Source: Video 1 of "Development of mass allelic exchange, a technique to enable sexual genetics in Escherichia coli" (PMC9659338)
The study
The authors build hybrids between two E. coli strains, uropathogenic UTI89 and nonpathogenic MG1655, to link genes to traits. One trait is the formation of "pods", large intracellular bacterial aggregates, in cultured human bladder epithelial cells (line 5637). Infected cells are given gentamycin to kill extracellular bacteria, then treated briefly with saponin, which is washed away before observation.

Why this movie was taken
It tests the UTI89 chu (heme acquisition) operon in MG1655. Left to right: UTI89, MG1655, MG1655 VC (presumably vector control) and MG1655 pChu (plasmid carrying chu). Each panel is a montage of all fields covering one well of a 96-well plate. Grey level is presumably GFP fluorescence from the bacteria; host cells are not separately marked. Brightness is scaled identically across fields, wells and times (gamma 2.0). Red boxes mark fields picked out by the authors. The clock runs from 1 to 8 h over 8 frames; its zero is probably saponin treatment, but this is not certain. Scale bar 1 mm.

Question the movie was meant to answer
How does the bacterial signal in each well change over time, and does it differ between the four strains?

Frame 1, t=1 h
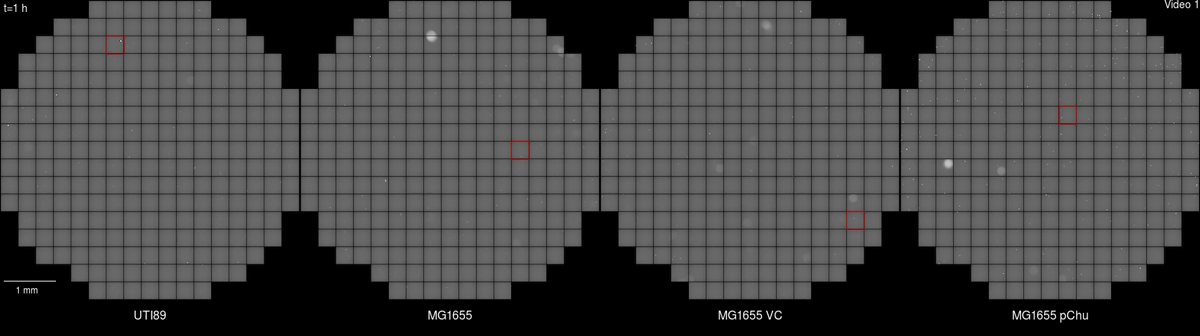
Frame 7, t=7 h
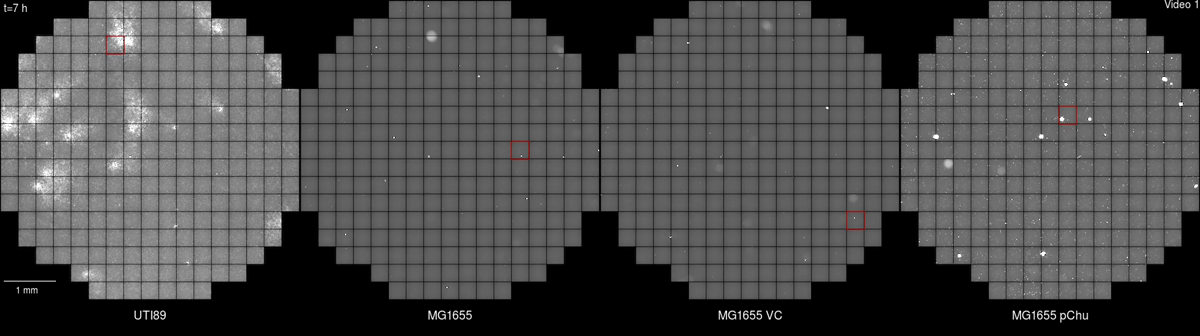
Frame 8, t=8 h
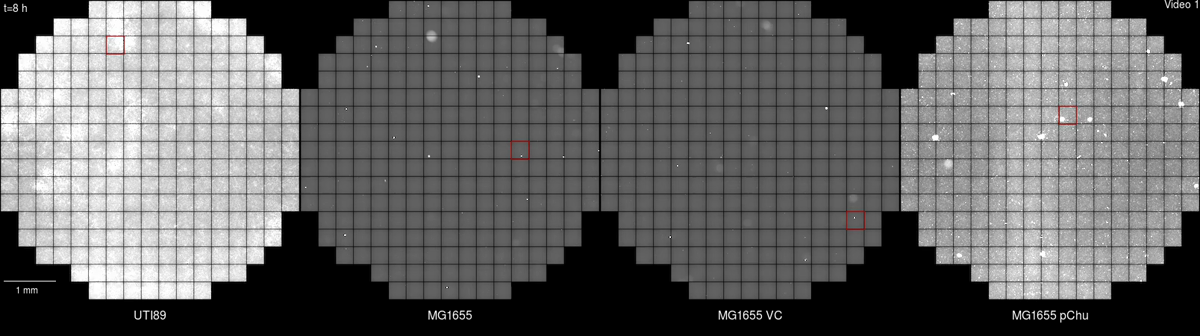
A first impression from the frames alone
MG1655 pChu makes large pods but does not disperse them: growth and exit look separable. At 7 h UTI89 signal has spread into wide grainy clouds. About a dozen pChu foci stay compact and bright, and most remain so at 8 h. The earlier notes put the start of UTI89 spreading at about one cell's width at 4 h, so pChu foci have passed that size without spreading. Heme uptake could plausibly restore intracellular growth. It is inference that MG1655 lacks another UTI89 factor (toxin, motility, altered adhesion or matrix) needed for host rupture or dispersal. Slower growth or the plasmid itself could also delay exit.

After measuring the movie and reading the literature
Heme-uptake pods stay compact while wild-type pods scatter
In one well, lab E. coli given a heme-uptake operon grew into 12 of 12 tracked clumps that stayed compact to 8 h, past the size at which the uropathogen's clumps in the neighbouring well had scattered; in the companion movie some uropathogen clumps stay just as compact first, and why they differ is untested.

The tests that would settle cause are missing: MG1655 pChu was filmed only to 8 h, in one well, without a host-membrane or death marker. What follows is a description with a cautious reading.

Uropathogenic E. coli that multiply inside bladder cells eventually break out and scatter. The first reader saw UTI89 clumps scatter in Movie S1 while MG1655 carrying the chu heme-uptake operon made large clumps that did not, and proposed that growth and exit are separable.

The picture is real. All 13 resolved UTI89 foci gained a surrounding halo at 5-6 h, from clumps of about 22-57 um. None of 12 pChu foci did by 8 h, although they ended at about 65-121 um. At matched core signal the counts are 23 of 27 UTI89 focus-frames and 0 of 32 pChu. Native-pixel crops and the authors' own Fig. S6A agree. A different threshold gives weak haloes in two pChu foci.

"Does not disperse" is too wide. The pChu well fills with signal between 6 and 8 h while MG1655 and vector control stay flat. The rise is as strong far from pods as near them, and the well began with three to six times more dots, so shed bacteria and residual small foci are both possible.

Movie S2, which lacks MG1655 pChu, gives mixed evidence. Three of six primary UTI89 foci stayed compact to about 107-150 um before loosening; three loosened earlier. My ring measure had overstated this and I corrected it against Fig. S6E. UTI89 without chu, with its other genes intact, showed 0 of 11 haloes by 8 h and 10 of 11 at 10-12 h. Among MG1655-derived hybrids 6 of 16 and 7 of 16 foci haloed, so scattering is possible on that backbone, though most hybrid foci were still compact when tracking ended, and UTI89 remained the most halo-prone strain at matched core (14/23). The hybrids also carry UTI89 DNA, and each movie has its own brightness scale.

I put delayed or variable scattering at about 50%, a missing UTI89 trait at 25%, and cohesion after exit at 15%, since masses near 100 um exceed the host cells.

The paper displays the contrast in Fig. S6A but discusses pod formation, size, shape and variability, not scattering. The nearest opened work, PMC11495030, already treats growth and dispersal as separable stages in UTI89; slow-maturing UTI89 mutants with late dispersal have precedent. What remains new is a one-well description of compact chu-bearing MG1655 pods.

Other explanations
1. MG1655 pChu lacks a UTI89 release or dispersal trait (about 25%). For: 0/12 v 13/13 in movie 1; MG1655-derived hybrids also mostly compact. Against: delta-chu UTI89 compact to 10-12 h; 3/6 UTI89 foci in S2 compact to pChu size; some hybrids scatter; no pChu data past 8 h.
2. The pChu masses have already outgrown or left the cell and merely cohere, so the difference is cohesion or motility after exit (about 15%). For: masses of 80-120 um exceed the host cells in Fig. 3D; irregular edge in Fig. S6A. Against: authors scored WGA-surrounded objects as pods in fixed samples; blur inflates size. No marker here can decide.
3. Display or segmentation artefact (about 5%). Against: scaling is uniform within the movie and Fig. S6A, scaled per image, shows the contrast. For: the ring measure missed early scatter in one S2 focus.
Other or mixed, about 5%.
Separate question, source of the pChu well's rise: shed from pods and mixed, or residual small foci growing. The flat profile and 141 starting dots fit both; undecided.

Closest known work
Nearest: PMC11495030 (opened, passages): UTI89 IBCs switch to dispersal with host rupture, and different gene sets are implicated in intracellular growth and dispersal. Same: growth and dispersal treated as separable stages. Differs: UTI89 mutants under urine, no chu transfer to MG1655, no size-matched imaging. Left as new: only the descriptive, one-well finding that chu-bearing MG1655 pods stay compact past the size at which UTI89 pods in the same movie scatter.
PMC9659338 (source, opened): same movies and stills, no analysis of scattering.
PMC9233674 (opened, passages): colonies rupture the host cell and disperse; DamX essential for infection-related filamentation.
PMC4959519 (opened, passages): chuA induced in IBCs; lacZ and galK mutants mature more slowly and lack pre-dispersal filaments at 16 h, a precedent for slow growth with late dispersal.
PMC10204954 (opened, passages): HlyA aids vesicle escape, not pod scattering.
PMC8354636 (not opened, abstract opening only): IBC dynamics in a bladder chip.

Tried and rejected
- First peak detection returned no foci, discarded. Halo/core flux ratio unstable at weak foci and raised background; replaced.
- My first reading that at least five S2 UTI89 foci stay compact to 93-142 um was too strong: the ring measure misses scatter inside 80 um. Native-pixel crops and solidity cut it to three of six.
- My first reading that the hybrids simply scatter was too strong: 6/16 and 7/16 did within tracking.
- Stationary out-of-focus discs are not pods; one such disc gave a constant 0.1 halo in a check.
- Background in the pChu well does not fall with distance from pods.
- Literature searches on commensal invasion and chu transfer found only the source paper.

